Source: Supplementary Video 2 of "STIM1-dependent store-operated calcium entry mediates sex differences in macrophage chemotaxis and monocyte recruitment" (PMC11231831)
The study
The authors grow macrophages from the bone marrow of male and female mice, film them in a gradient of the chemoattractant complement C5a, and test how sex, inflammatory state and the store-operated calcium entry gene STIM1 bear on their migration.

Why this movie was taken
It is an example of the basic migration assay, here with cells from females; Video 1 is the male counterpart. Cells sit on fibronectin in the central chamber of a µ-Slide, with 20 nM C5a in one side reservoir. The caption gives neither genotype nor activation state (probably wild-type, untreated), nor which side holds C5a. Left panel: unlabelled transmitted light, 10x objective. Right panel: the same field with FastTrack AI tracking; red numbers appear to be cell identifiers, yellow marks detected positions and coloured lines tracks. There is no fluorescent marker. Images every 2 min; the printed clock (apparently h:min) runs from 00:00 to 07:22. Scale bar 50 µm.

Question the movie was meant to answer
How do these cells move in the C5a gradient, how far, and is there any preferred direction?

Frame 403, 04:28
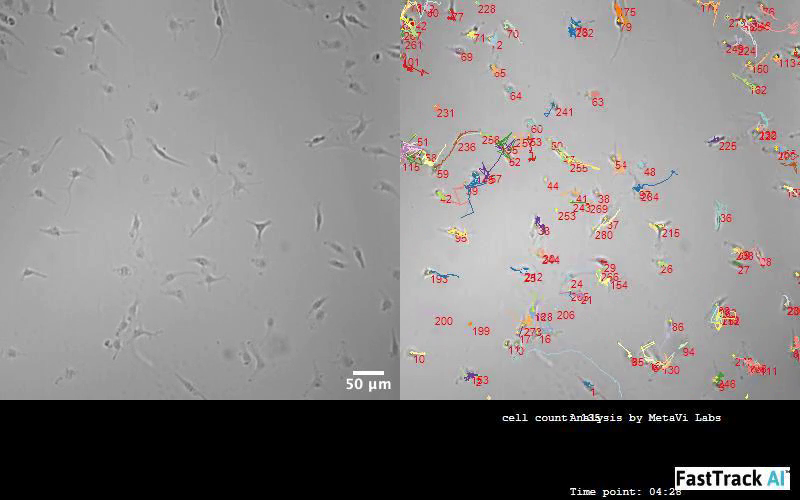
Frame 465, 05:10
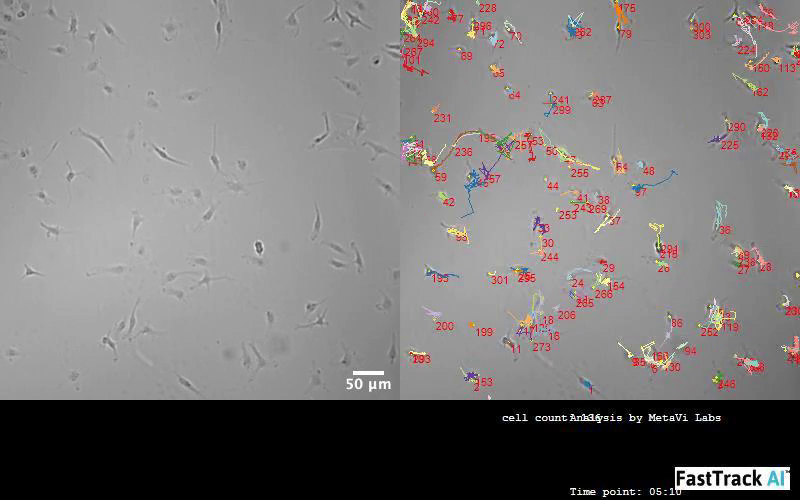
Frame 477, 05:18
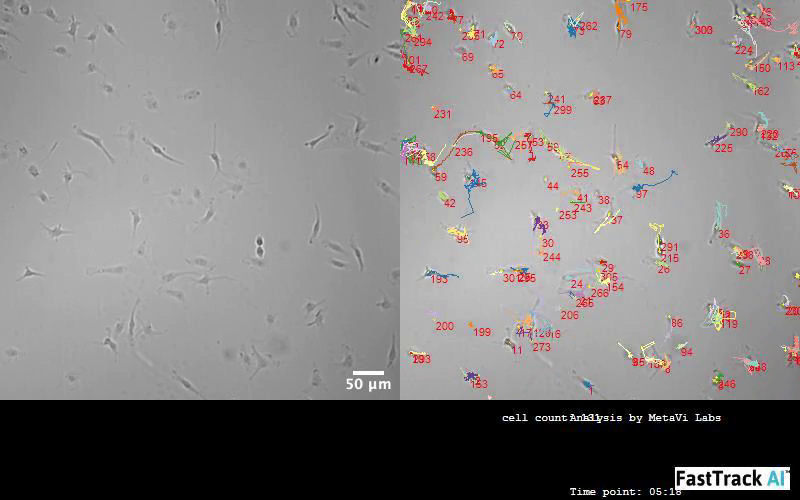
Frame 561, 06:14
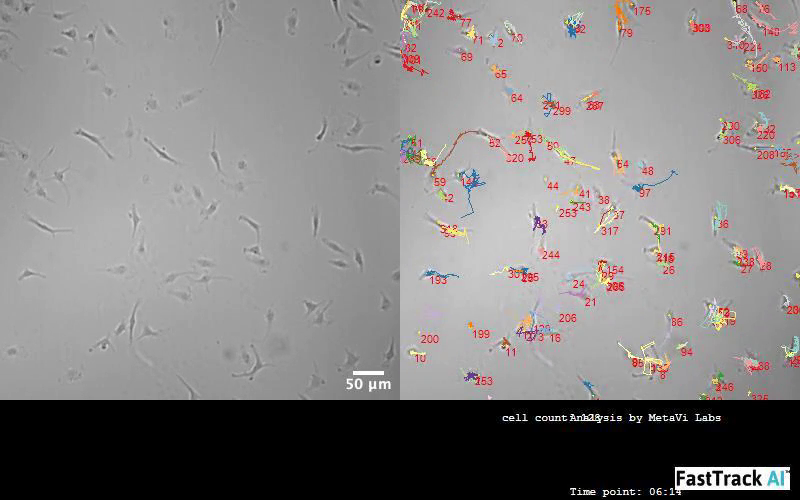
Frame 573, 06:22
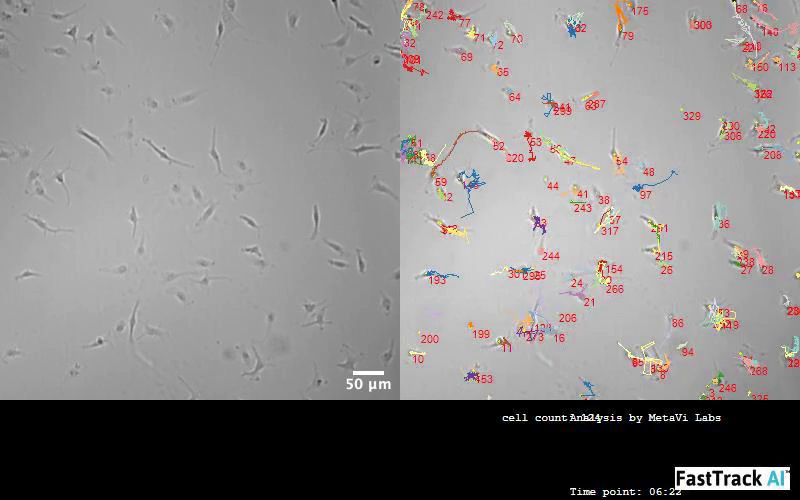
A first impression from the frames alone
The division follows the mother's anchored tail, and one daughter returns to the ground the mother had left. In the frames, the T-shaped cell loses both arms and rounds. It splits into two lobes along the line of its former tail by about 05:18. The daughters then respread along that line: 291 reoccupies the mother's former position and 215 settles at the old tail end beside 26. From other work, retraction fibres can orient spindles in HeLa cells. Inference: a migratory tail may act as a lasting adhesive memory that sets both the division axis and the daughters' first paths, so that division separates sisters along the mother's earlier track. This is one cell, and chance alignment is possible.

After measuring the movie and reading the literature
Dividing macrophage's daughter refills its mother's outline
In one tailed macrophage that rounded up and divided, the split began at an angle to the tail, the daughters then came into line with it, and one of the two refilled the mother's Y-shaped outline, no more closely than other cells here refill their own.

The tests that would settle cause (labels for membrane, adhesion and spindle, cutting the tail, many divisions) cannot be run here. The comparison that could be run went against a special mitotic memory.

The division itself is genuine. In the unlabelled panel a T-shaped female macrophage draws in its arms, slides about 29 um down its tail line and rounds into a pear with a thin thread toward the tail end. Two lobes appear at frame 465 and respread from about 489.

That it divides along the tail needs correcting. The tail is within about 6 degrees of vertical for most of the approach, though fits reach 16 degrees while it retracts. The first lobes are about 31 degrees off, then 17, 9 and finally near zero over about 8 minutes. Alignment therefore comes after furrowing begins. The only other division found, a tailed cell at the top edge, split 10-17 degrees from its proximal tail and drifted to about 15-23 degrees. So final alignment holds in 1 of 2 cells.

That one daughter returns is right for 1 of 2 daughters of this cell. Daughter 291 re-forms the mother's Y, with 87% of its pixels in her last outline at frame 523, falling to 38% at 643. Her sister 215 starts at the tail end, then turns sideways and is almost wholly outside by 547 (crop-limited). Neighbour 26 may have deflected it.

The return is also unremarkable. Segmented cells of the same field overlap their own earlier outlines with medians of 0.66-0.86, and half match or beat 0.87 in the same window. The mother had used the same line since frame 1. A lasting adhesive track or low motility would suffice.

The most economical account is ordinary adhesion-guided division: attachment on the tail side loosely biases the split and leaves a footprint to refill. What is seen is a thread, moving lobes and one refilled outline. Retraction fibres, adhesion, force and any causal role of the tail are untested. I claim nothing beyond these two divisions.

The source paper measures tails in migrating cells, but the passages found and Figs 1, 4, 5 and 6 and mmc4.pdf show no division. The nearest opened paper, PMC7614879, states that daughters respread along retraction fibres into the mother's footprint; PMC12193269 links the last elongated axis to the spindle; PMC8257581 shows footprint return without division. What is left as new is one macrophage example, of low interest.

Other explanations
1. Persistent substrate track or deposited footprint, independent of mitosis (about 50%, not exclusive). For: line and Y used from frame 1; other cells re-occupy outlines equally; footprint memory published. Against: does not explain the thread during rounding. Not separable here.
2. Low motility alone (about 50%, not exclusive). For: control medians 0.66-0.86; short female M0 tracks in Fig 1A. Against: both arms were restored after complete rounding.
3. Chance alignment of the axis (about 25%). Two cells each within about 30 deg would occur by chance with probability about 0.11, but the first-furrow values of 31 and 39 deg would miss even that limit. Rotation is a weak null for tethered daughters.
4. Neighbour 26 deflected daughter 215 (10-20%): not tested.
5. Tracking artefact: excluded for the division, seen without the overlay.

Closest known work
Nearest, opened: PMC7614879 (MCF10A). It states that retraction fibres guide the spindle, keep a memory of interphase shape, and that daughters respread along them to re-occupy the mother's footprint; it credits earlier work including Mali 2010 (HeLa; not opened). Same: footprint refilling. Differs: epithelial cells, quantified. Left as new: only a macrophage example (1 daughter).
PMC12193269 (opened; HeLa, NIH/3T3): the long prometaphase axis predicts spindle orientation better than the interphase axis. Same: cell rounding onto its last attached side. Differs: first furrow here is still oblique.
PMC7619237 (opened; endothelial and mesenchymal-like cells): elongated cells keep interphase morphology through mitosis. Partly like the second cell's persistent tail.
PMC8257581 (opened): migrating cells return to their own footprints; no division.
PMC7521479 (abstract only): memory of the interphase axis.
No macrophage case found in checks.

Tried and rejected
A bright-round-cell detector caught both accepted divisions (scores 0.36 and 0.31) and many non-dividing cells; selected strong or transient candidates were viewed. Male cells that rounded then lost contrast or stayed round were not counted. Detection is not exhaustive, least at edges. Rotation null judged weak, so same-field control added; its objects were not individually identified. Lobe fit at 487 failed (3.7 um separation). Lower-daughter overlap is truncated by the crop. First-furrow angles are poorly resolved. The claim in the first draft that sisters are generally reeled into line was dropped: the second cell goes the other way.

